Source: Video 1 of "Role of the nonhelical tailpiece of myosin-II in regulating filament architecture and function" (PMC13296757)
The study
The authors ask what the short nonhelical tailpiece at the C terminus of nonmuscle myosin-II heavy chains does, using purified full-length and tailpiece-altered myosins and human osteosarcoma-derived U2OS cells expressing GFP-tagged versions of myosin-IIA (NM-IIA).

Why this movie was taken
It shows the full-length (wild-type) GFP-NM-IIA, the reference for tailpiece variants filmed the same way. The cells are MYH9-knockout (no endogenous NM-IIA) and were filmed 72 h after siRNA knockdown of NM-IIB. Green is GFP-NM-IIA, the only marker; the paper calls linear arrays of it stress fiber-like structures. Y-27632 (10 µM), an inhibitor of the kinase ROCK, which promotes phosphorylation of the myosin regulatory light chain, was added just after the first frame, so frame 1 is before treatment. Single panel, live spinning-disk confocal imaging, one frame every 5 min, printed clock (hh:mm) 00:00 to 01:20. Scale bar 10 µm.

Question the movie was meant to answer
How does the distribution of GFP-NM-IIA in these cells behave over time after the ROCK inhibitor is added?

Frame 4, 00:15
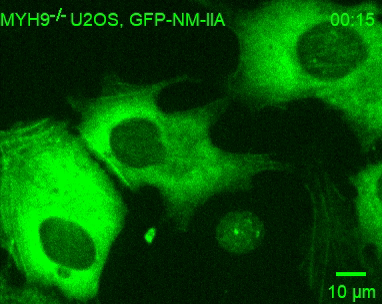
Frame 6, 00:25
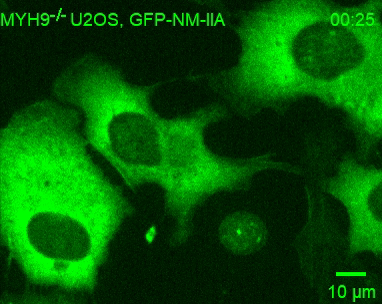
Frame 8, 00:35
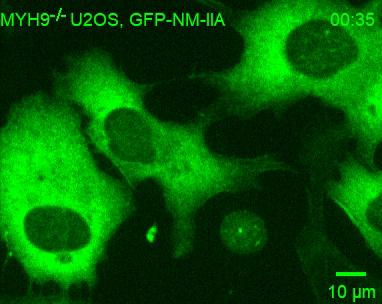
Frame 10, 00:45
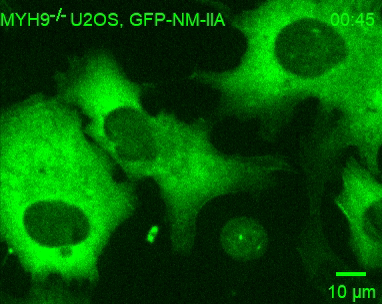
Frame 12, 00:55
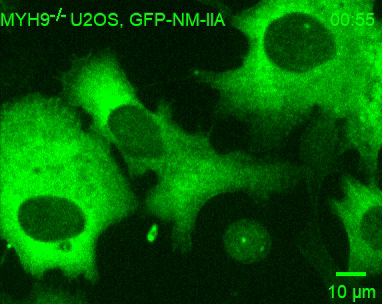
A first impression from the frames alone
The lowest-signal cell keeps fine NM-IIA fibers after the large cell has lost its own, and later regains parallel streaks. Seen: the dim cell's fibers stay sharp at 00:15–00:20, when the large cell's interior arrays are nearly gone. They become hard to see by about 00:45. From 01:05–01:10 streaks return in its narrowing fan, with one main line at 01:15 and several parallel lines at 01:20, while the drug is still presumed present. Inference: sensitivity to ROCK inhibition may depend on expression level. At low NM-IIA, residual MLCK or MRCK activity, or residual NM-IIB co-filaments, could keep a larger share assembled. Tension as the fan stretches could also promote reassembly. Thin, dim cells also show fibers better because little diffuse signal hides them.

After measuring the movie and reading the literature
Faint cell's fibers look long-lived; streaks return late
After a drug that dissolves myosin fibers, the one faint cell in the movie seems to keep its fibers longest, but bright cells' glow hides theirs, three of four brighter cells also keep some, one brighter cell also forms a new line later, and the authors already report such regrowth.

The claim that low expression protects myosin arrays rests on one dim cell, and the tests it needs (many cells, total GFP, z-stacks, staining for pRLC and NM-IIB) cannot be run on this movie.

When ROCK is blocked, myosin-IIA leaves its linear arrays and spreads through the cytoplasm. The dim cell's lines are clear at 00:15-00:20 and fade by about 00:40. The large cell's lines vanish from open cytoplasm at 00:10, yet stay visible under its nucleus, where little diffuse GFP lies, for two or three more frames. The dim cell's own fiber pattern, pasted into the bright cytoplasm, is detectable at 00:10, borderline at 00:15 and lost at 00:20. Much of the difference is therefore concealment.

It is not all concealment. Even under the nucleus the large cell keeps less of its contrast at 00:20, 0.18 against 0.40. This goes against pure masking. Thickness, focus, fiber position or expression could each cause it, and it compares one patch in each of two cells.

The other brighter cells argue against expression. Three of four keep lines at 00:15. The fourth, about three times brighter than the dim cell, has no clear line at 00:20-00:30 and then shows a sharp rim line at 00:35-00:45. Late reappearance is not particular to low signal. In Video 3, persistence does not follow dimness by eye.

The late streaks in the fan are real: line contrast climbs from about 2 to 7.1 by 01:20 with a flat perpendicular control, and nothing shows at 01:05. The fan does not narrow at the level measured while its signal triples. Bright signal continuous with the large cell advances down the fan in the same frames, so the streaks may belong to either cell or to an overlap. "The dim cell regains fibers" is not secured.

The nearest paper is the source itself. It states that Videos 1 and 2 show de novo assembly of myosin-IIA stress fibers at distinct locations under drug, and explains it by unphosphorylated myosin above its critical concentration. It plots about half of cells keeping fibers; Figs. S3, 9 and S4 show fibers without detectable phosphorylation. PMC7415145 states that peripheral fibers outlast central ones. Only a per-cell expression link would be new, and this movie gives one cell for it and four that do not clearly follow it.

Verdict: the streaks and lingering lines are seen; cause and cell ownership are untested; the expression idea is not supported.

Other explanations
A. Low expression protects arrays, about 7%. For: faster fractional loss in the large cell, 1 dim cell against 1 bright cell. Against: arrays retained in 3 of 4 brighter cells and regained in the fourth; Video 3 shows no such order; the paper's critical-concentration argument predicts more assembly at higher concentration.
B. Fiber position: peripheral arrays outlast central ones, about 40% as a contributor. For: stated in PMC7415145; most surviving lines in brighter cells are at rims. Against: some dim-cell fibers are interior.
C. Focus or thickness, about 30% as a contributor. The large nucleus becomes sharply outlined only at frame 3 and a round object appears only at frame 2 (overview). This would also make shadowed fibers fade faster. No z-stack, untested.
D. Late streaks are concentration by narrowing, folds or overlapping lamellae, about 15%. Against simple narrowing: constant width, tripled signal. Folds and overlap are not excluded.
E. Residual MLCK, MRCK or NM-IIB: possible, untested. NM-IIB knockdown is incomplete; about 20% of cells keep detectable pRLC in the knockout background.
F. Stretch-driven reassembly: possible, untested. The new right-edge rim line lies on a concave edge, which fits but does not show it.

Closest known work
PMC13296757 (opened), nearest: same movie; reports weak residual fibers in half the cells and de novo assembly under drug; gives no relation to per-cell GFP in the passages read. PMC7415145 (opened): states that central fibers are lost soon after Y-27632 and peripheral ones less affected; about position, not dose. PMC12386929 (opened): U2OS and 3T3 with Y-27632, myosin phosphorylation still high at 30 min and partly recovered by 360 min; adhesions rather than GFP-myosin. PMC13031461 (opened): review; ZIPK, CITK and MRCK can phosphorylate RLC. PMC4559901 and PMC8391736: openings only. Left as new: only the untested per-cell expression link and the exact place of the late arrays.

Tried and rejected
Structure-tensor coherence in fixed boxes: dominated by edges and entering neighbors. Best-angle contrast: maxima landed on cell or nuclear edges, replaced by fixed angle with an orthogonal control. Upper-left bright-cell maximum in a check: contaminated by the border, replaced by a line amplitude that must exceed both flanks; that measure still jumps between positions in the middle cell and has a background of about 11-18 in bright cells, so only the clear peaks are used. Total GFP per cell: not measurable, cells leave the field. Ownership of the fan: no test possible with one channel. Literature search for tail reassembly under Y-27632: nothing close.

